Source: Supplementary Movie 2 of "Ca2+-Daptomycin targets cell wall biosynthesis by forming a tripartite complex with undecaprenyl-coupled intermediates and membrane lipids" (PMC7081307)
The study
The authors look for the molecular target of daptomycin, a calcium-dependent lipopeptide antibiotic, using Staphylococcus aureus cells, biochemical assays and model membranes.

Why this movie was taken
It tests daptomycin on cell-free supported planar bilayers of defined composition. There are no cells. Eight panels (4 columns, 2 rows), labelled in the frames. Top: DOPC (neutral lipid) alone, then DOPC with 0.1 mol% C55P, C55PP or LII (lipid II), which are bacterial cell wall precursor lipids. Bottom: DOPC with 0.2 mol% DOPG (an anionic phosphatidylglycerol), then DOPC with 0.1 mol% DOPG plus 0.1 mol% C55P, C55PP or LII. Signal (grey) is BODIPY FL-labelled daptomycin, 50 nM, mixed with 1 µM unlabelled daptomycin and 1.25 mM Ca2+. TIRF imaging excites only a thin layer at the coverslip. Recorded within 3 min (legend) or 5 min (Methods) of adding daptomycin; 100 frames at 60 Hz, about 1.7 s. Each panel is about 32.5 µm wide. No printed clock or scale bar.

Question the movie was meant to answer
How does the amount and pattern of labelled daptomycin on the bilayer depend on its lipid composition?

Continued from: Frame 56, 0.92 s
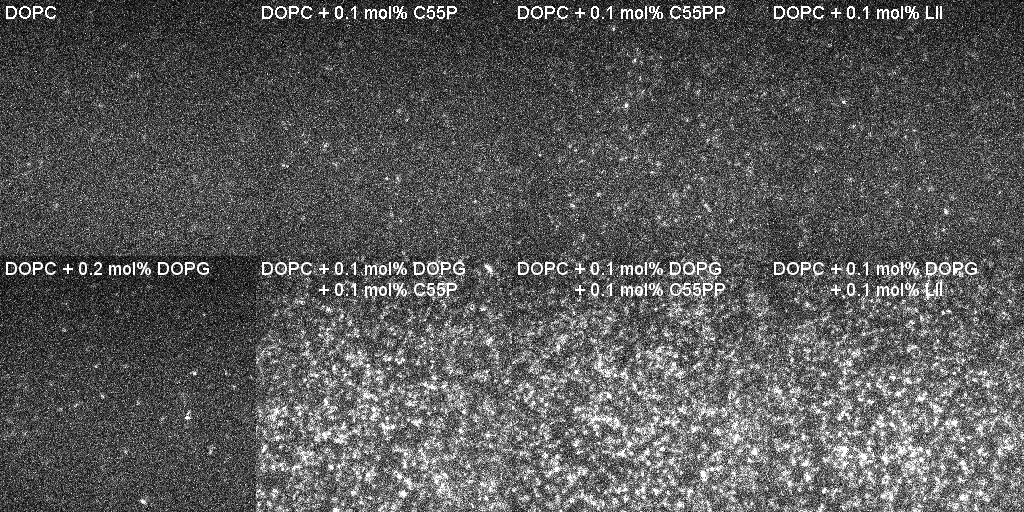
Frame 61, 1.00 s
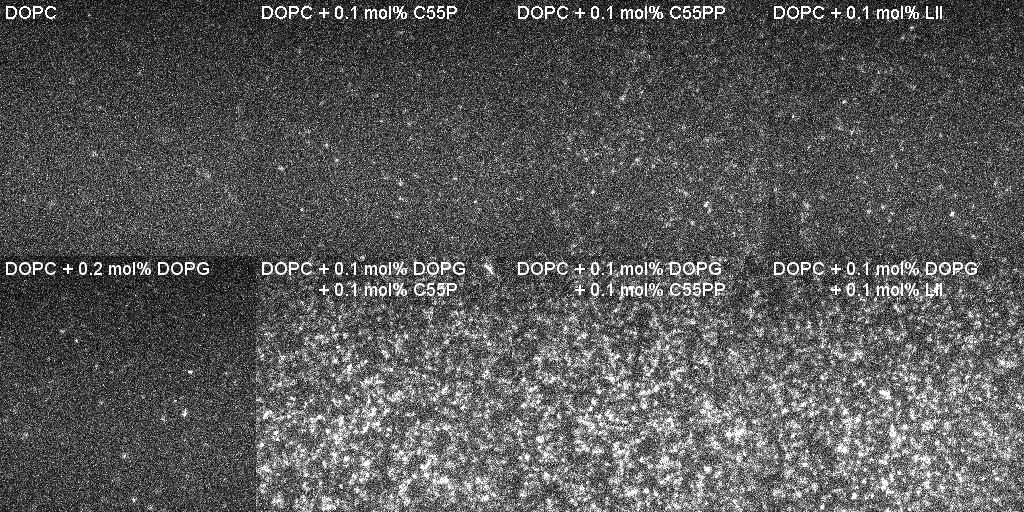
Daptomycin keeps its pattern over these 80 ms: dense, reshuffling drug where DOPG accompanies a precursor, with signal about 12–19% below the start, and only scattered drug elsewhere. On DOPG + C55PP, a curved line of drug signal shows briefly and is lost within a frame or two, like the one at 0.58 s; such short-lived shapes fit crowded mobile molecules better than domains.

On DOPG alone, the drug spot nearest the lower edge shifts by about a micrometre in the first few frames, then barely moves. If it is the same drug throughout, it may have slipped from one weak trap to another, but a pause within free diffusion could look the same. Two spots higher up stay within about 0.1 µm, so this recording does not drift and the shift belongs to the drug.

On lipid II alone, the compact spot creeps by under a micrometre while a spot higher up stays fixed, so mobile and stuck drug still coexist.

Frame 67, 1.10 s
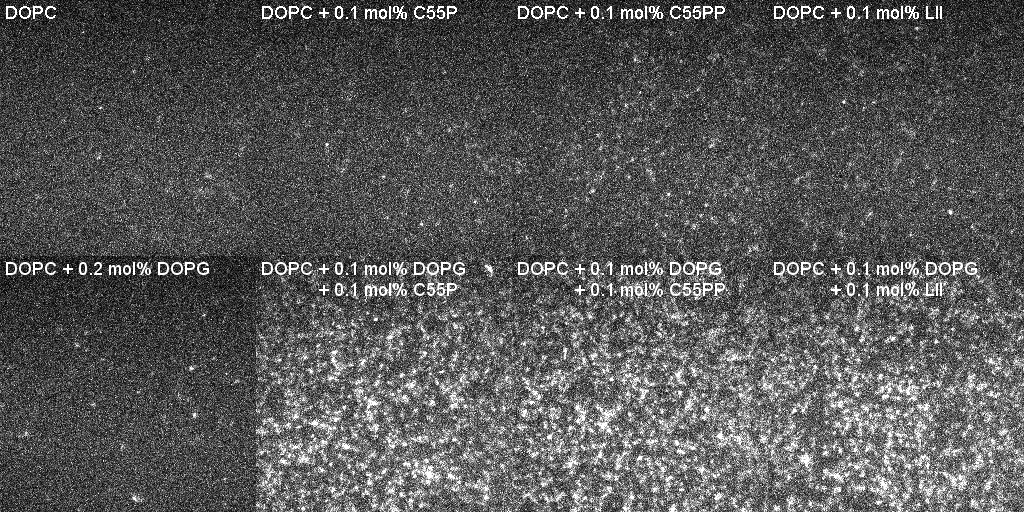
Daptomycin keeps reshuffling densely wherever DOPG accompanies a precursor, its signal now about 13–18% below the start, and no other bilayer gains lasting coverage. C55PP alone is also losing spots, and its small excess over DOPC is down by about a third. A bilayer without DOPG fades too, as bleaching would predict.

On DOPG alone, one drug spot in the lower half creeps sideways by about 1.1 µm over several frames, while its neighbour a few micrometres higher shifts by less than half as much and the fixed spots do not move. The moving drug is therefore probably membrane-bound and diffusing.

On lipid II alone, the compact spot that wandered earlier now stays within roughly 0.4 µm of its mean position throughout. A freely diffusing lipid would usually stray about twice as far, so temporary trapping or a slow drug–lipid complex looks likelier than at 0.83 s, when the pause was shorter. On C55PP alone, a spot brightens, holds its place for about four frames and then fades, perhaps from brief retention followed by release or fluorophore loss.

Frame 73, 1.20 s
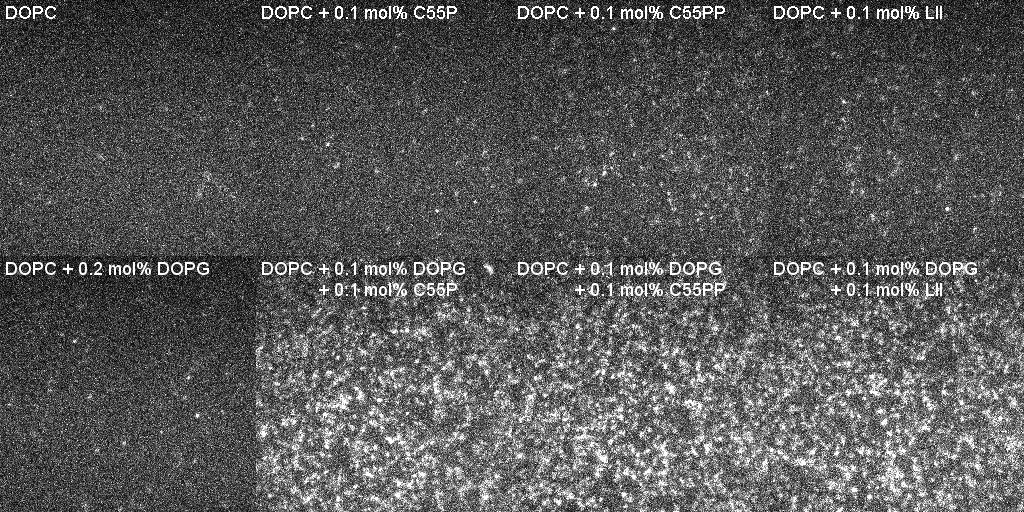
Daptomycin stays dense and reshuffling on bilayers with DOPG plus any precursor, its signal about 13–18% below the start, and no other bilayer gains lasting drug.

On DOPG alone, the drug spot near the lower edge, present since it appeared at 0.33 s, is gone from the last few frames after about 0.8 s. It disappears abruptly, and during its life it stepped like a diffusing lipid yet stayed within about 2 µm. Retention there was long but not permanent; release, fluorophore loss or escape by diffusion could each end it.

On lipid II alone, the compact spot shifts one way and then back, covering roughly 1 µm. That weakens the trapping suggested at 1.10 s and favours membrane-bound drug that pauses at times, since the spot above it stays fixed.

On DOPC alone, faint signal forms a bent line a few micrometres long at the site where drug has been bright, on and off, since the first frame. A fixed deposit with loose, drug-bearing arms or a defect collecting drug is possible, but this is not broad recruitment.

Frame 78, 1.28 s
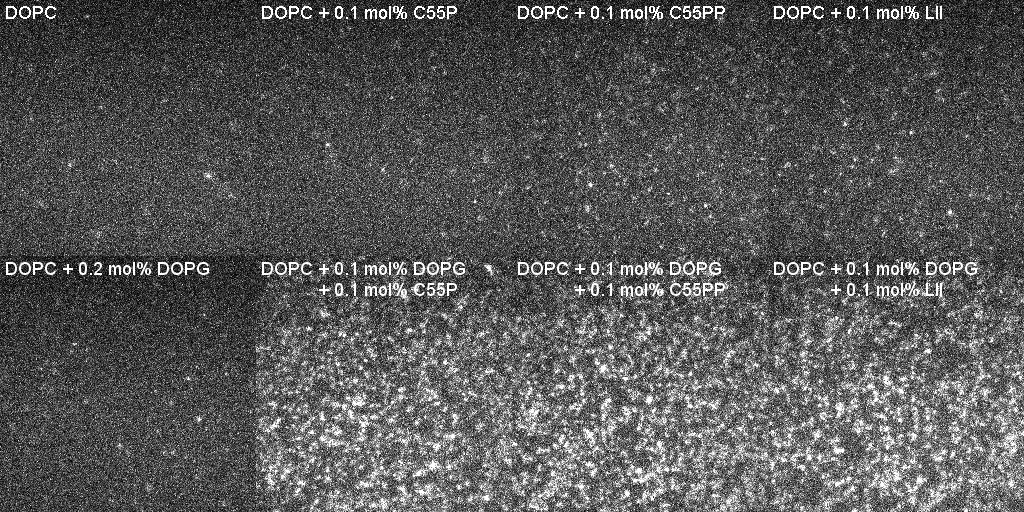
Daptomycin remains dense wherever DOPG accompanies a precursor, its signal about 13–20% below the start, and no other bilayer gains lasting coverage.

On DOPC alone, the bent line of drug signal blurs for a few frames, then returns as a compact bright spot with a faint tail, at the site occupied since the start. Such recurrence makes chance overlap unlikely. A flexible drug–lipid aggregate or membrane tubule anchored there and moving within the thin TIRF layer would change shape like this; a defect collecting drug remains possible. Either way it is a local irregularity, not recruitment by neutral lipid.

On DOPG + lipid II, a bright accumulation 2–3 µm wide holds roughly its place for three camera frames, then breaks into smaller patches. A transient cluster or crowded mobile drug could do this, but a stable domain would not.

On lipid II alone, the compact spot strays by only about 0.7 µm, still intermittently slow.

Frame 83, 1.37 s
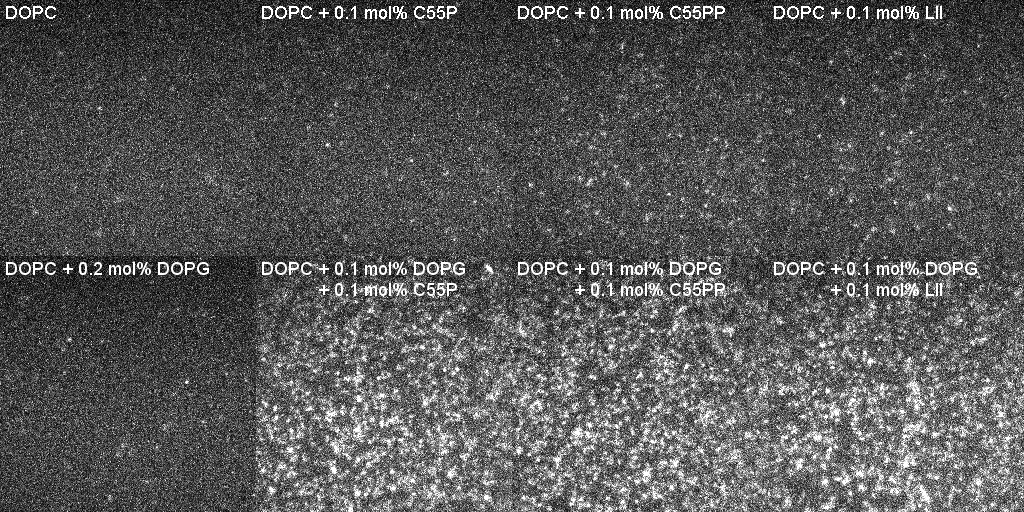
Daptomycin remains dense and reshuffling wherever DOPG accompanies a precursor, its signal about 12–20% below the start, and no other bilayer gains lasting coverage.

On DOPC alone, the compact spot spreads within a frame into a faint line, then fades to a weak glow at the same site. Brightness that comes and goes in one place fits a flexible, anchored aggregate or membrane tubule moving within the thin TIRF layer better than new drug binding, though a defect that collects and releases drug is still possible.

On DOPG alone, one drug spot strays by less than about 0.7 µm and dims in the last two frames, while a neighbour about 5 µm away stays within half a micrometre. The dimmed spot is still detectable, so this is not evidence of release; loss of one of several fluorophores, or blur from a faster step, would also dim it.

On DOPG + lipid II, drug forms a bright strip several micrometres long at the end; one frame cannot show that it is a stable cluster. The compact spot on lipid II alone still strays little.

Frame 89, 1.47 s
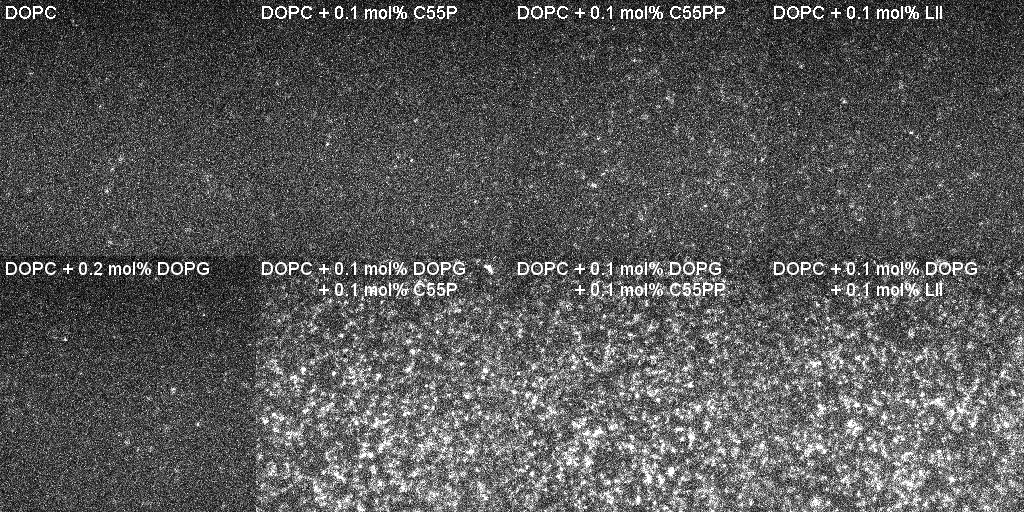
Daptomycin remains dense and reshuffling where DOPG accompanies a precursor, its signal about 12–20% below the start, and sparse elsewhere. On DOPG + lipid II, the bright strip seen at 1.37 s keeps part of its outline for a frame or two, then breaks up. That lifetime fits a transient cluster or crowded mobile drug, not a stable domain.

On DOPG alone, one drug spot first holds still, then travels roughly 2 µm, while another strays by only about 0.6 µm and two more stay fixed. Drift cannot explain that difference, so the traveller is probably membrane-bound drug diffusing laterally, perhaps after leaving a weak trap. Even mobile, bound drug does not build dense coverage there.

On lipid II alone, the compact spot seen since about 0.6 s vanishes at full brightness within one frame and stays absent for the last few, while the fixed spot higher up remains. Such an abrupt end to roughly 0.8 s of retention suits release, fluorophore loss or blinking better than slow dispersal, though rapid escape is possible.

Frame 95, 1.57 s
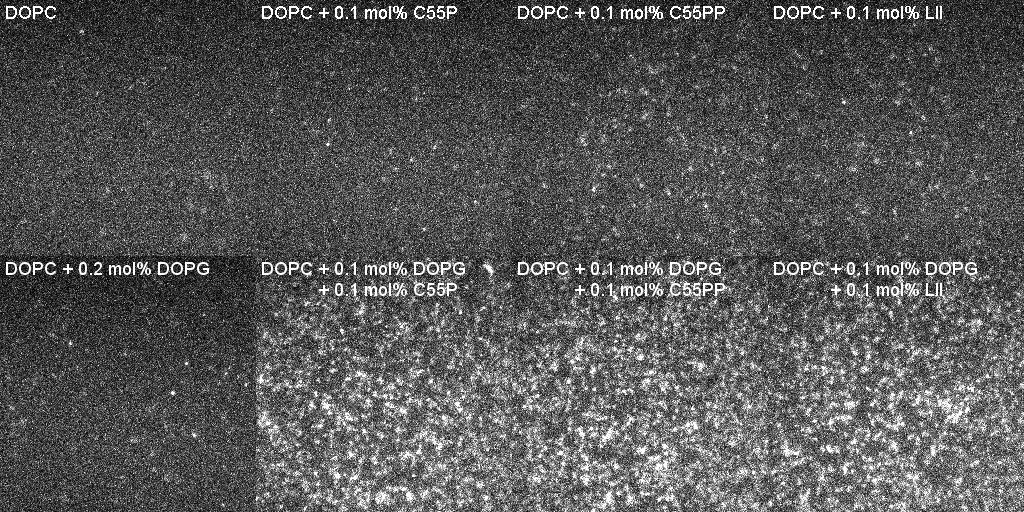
Daptomycin remains dense and reshuffling where DOPG accompanies any precursor, its signal about 14–22% below the start, and elsewhere it stays sparse with no lasting gain.

On DOPG alone, a drug spot shows for about three camera frames, roughly 2.5 µm from another spot, and is then gone while its neighbour persists. Brief binding and release would do this, as would fast diffusion or fluorophore loss. Lower down, one spot stays within about half a micrometre while another creeps by roughly 1.5 µm, so loosely held and mobile drug coexist. Anionic lipid alone evidently lets drug bind for tens of milliseconds without accumulating.

On lipid II alone, the wandering compact spot has not returned at its former brightness. Only dimmer spots show within about a micrometre of its last position in some later frames, so loss and partial dimming remain hard to tell apart; the fixed spot higher up persists. On DOPG + lipid II, drug brightens a region several micrometres wide toward the end, but its outline keeps changing, so local crowding is at least as likely as a cluster.

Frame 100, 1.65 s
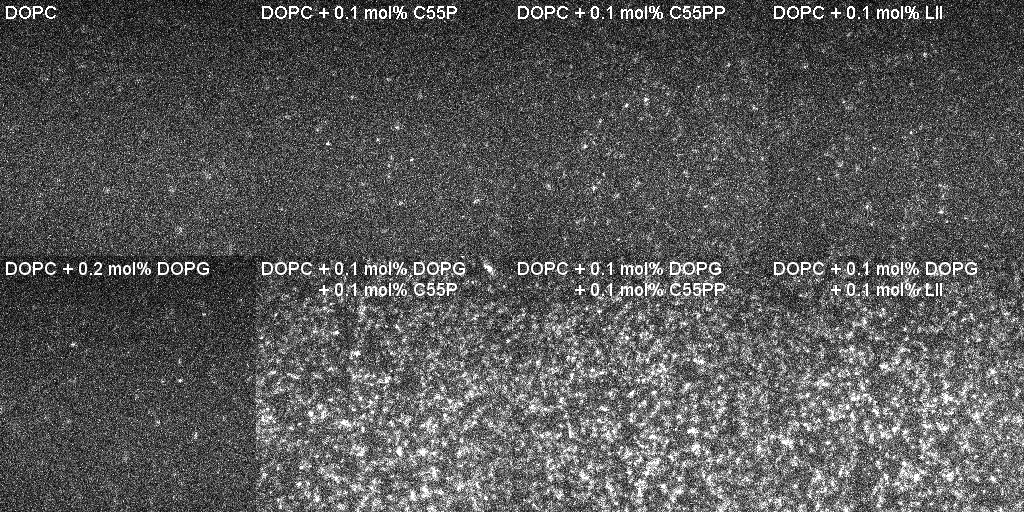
Daptomycin binding ends the recording with the same contrast as it began: dense, reshuffling drug wherever DOPG accompanies C55P, C55PP or lipid II, and only scattered drug elsewhere. The dense signal is nevertheless lower by about 25, 19 and 15% respectively, a steady fade that probably reflects bleaching. On DOPG + lipid II, the brightened region lasts about three camera frames, shrinks toward a compact spot, then merges into smaller patches, so if it was a drug–lipid cluster, it was transient.

On DOPG alone, one drug spot creeps steadily by about 1.5 µm while a neighbour about 5 µm lower stays within roughly 0.3 µm. Mobile and retained drug therefore coexist without building coverage.

On lipid II alone, a compact spot appears near the lower edge and is followed for about five frames. It starts within about half a micrometre of where the earlier spot vanished, is about as bright, and moves slowly. Newly bound drug is possible, but so is the earlier drug returning after blinking, so the loss inferred at 1.47 s is less certain.

The result supports joint recruitment by phosphatidylglycerol and a precursor, probably through their shared undecaprenyl phosphate portion; later work describes this as a tripartite complex [PMC10846014]. The movie does not show the complex's structure.

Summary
Daptomycin is a lipopeptide that other work shows needs Ca2+ to insert into membranes containing phosphatidylglycerol. Here, in Ca2+, it accumulates densely only where DOPG accompanies an undecaprenyl precursor (C55P, C55PP or lipid II). Recruitment preceded recording: the contrast is present from 0.00 to 1.65 s, so the movie does not show the build-up. The dense signal is not constant, however: above the DOPC level it falls steadily by about 25% (C55P), 19% (C55PP) and 15% (lipid II), while DOPC stays level. Bleaching is the likely cause, because C55PP alone fades too, but net release is not excluded. On the mixed bilayers the bright pattern loses about half its remaining resemblance per camera frame and nearly all within ten, which fits lateral diffusion of crowded molecules or small complexes, with or without exchange; camera noise alone would not decay gradually. Elsewhere, some spots stay within about 0.1 µm while most move at about 1.5–2.3 µm²/s, near the 2–3 µm²/s of a lipid dye in another supported bilayer [PMC4704007]. Single spots on DOPG alone (0.33–1.15 s) and lipid II alone (about 0.6–1.42 s) lasted 0.8 s within about 2 µm, then vanished abruptly; the second may have returned at 1.58 s.

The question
The movie answers this clearly for amount and partly for pattern. DOPC, 0.2 mol% DOPG or a single precursor holds only separate spots: fewest on DOPC, about three times as many on DOPG and C55P, more on lipid II, most on C55PP. DOPG plus any precursor gives dense, uneven coverage. Every frame shows this; 0.00, 0.75 and 1.65 s suffice. More total dopant does not explain it, because DOPG alone was also 0.2 mol%, although 0.2 mol% precursor alone was not tested. In a companion recording of the paper, pre-binding the precursor with friulimicin, bacitracin or oritavancin leaves the mixed bilayers nearly empty, so an accessible precursor is needed. The pattern is changeable patches without demonstrable stable domains. The three mixtures begin within about 4% of each other; uneven illumination, some clipped bright signal and one recording each do not allow them to be ranked. Nor does the movie show reproducibility, binding kinetics or complex structure.

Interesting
1. C55PP alone gathers more drug than C55P or lipid II alone, though the gap narrows as it fades (about 100 to 64 spots; lipid II about 52 to 42). Its exposed pyrophosphate might bind Ca2+ and drug weakly, while lipid II's sugar-peptide headgroup hinders access. The difference is fairly clear here, but the cause is a guess. Test: count spots on replicate bilayers across Ca2+ and precursor concentrations, with equal illumination.

2. Densely bound drug appears to remain fluid, without lasting large domains. Daptomycin may act through small or short-lived complexes. I am fairly sure the pattern is mobile, less sure how much is diffusion and how much exchange, and unsure of complex size. Test: photobleaching recovery, single-molecule tracking with far less labelled drug, and FRET between labelled drug molecules.

3. Fixed and mobile drug coexist on sparse bilayers, for example on DOPG and lipid II alone. On DOPC alone, one site bright from the first frame later grows changing arms, probably an anchored aggregate or tubule. Defects, weak lipid binding or small oligomers could hold the drug. I am sure of the coexistence, but not of the cause. Test: track spots alongside a labelled lipid, count bleaching steps, and vary laser power to separate release from bleaching.

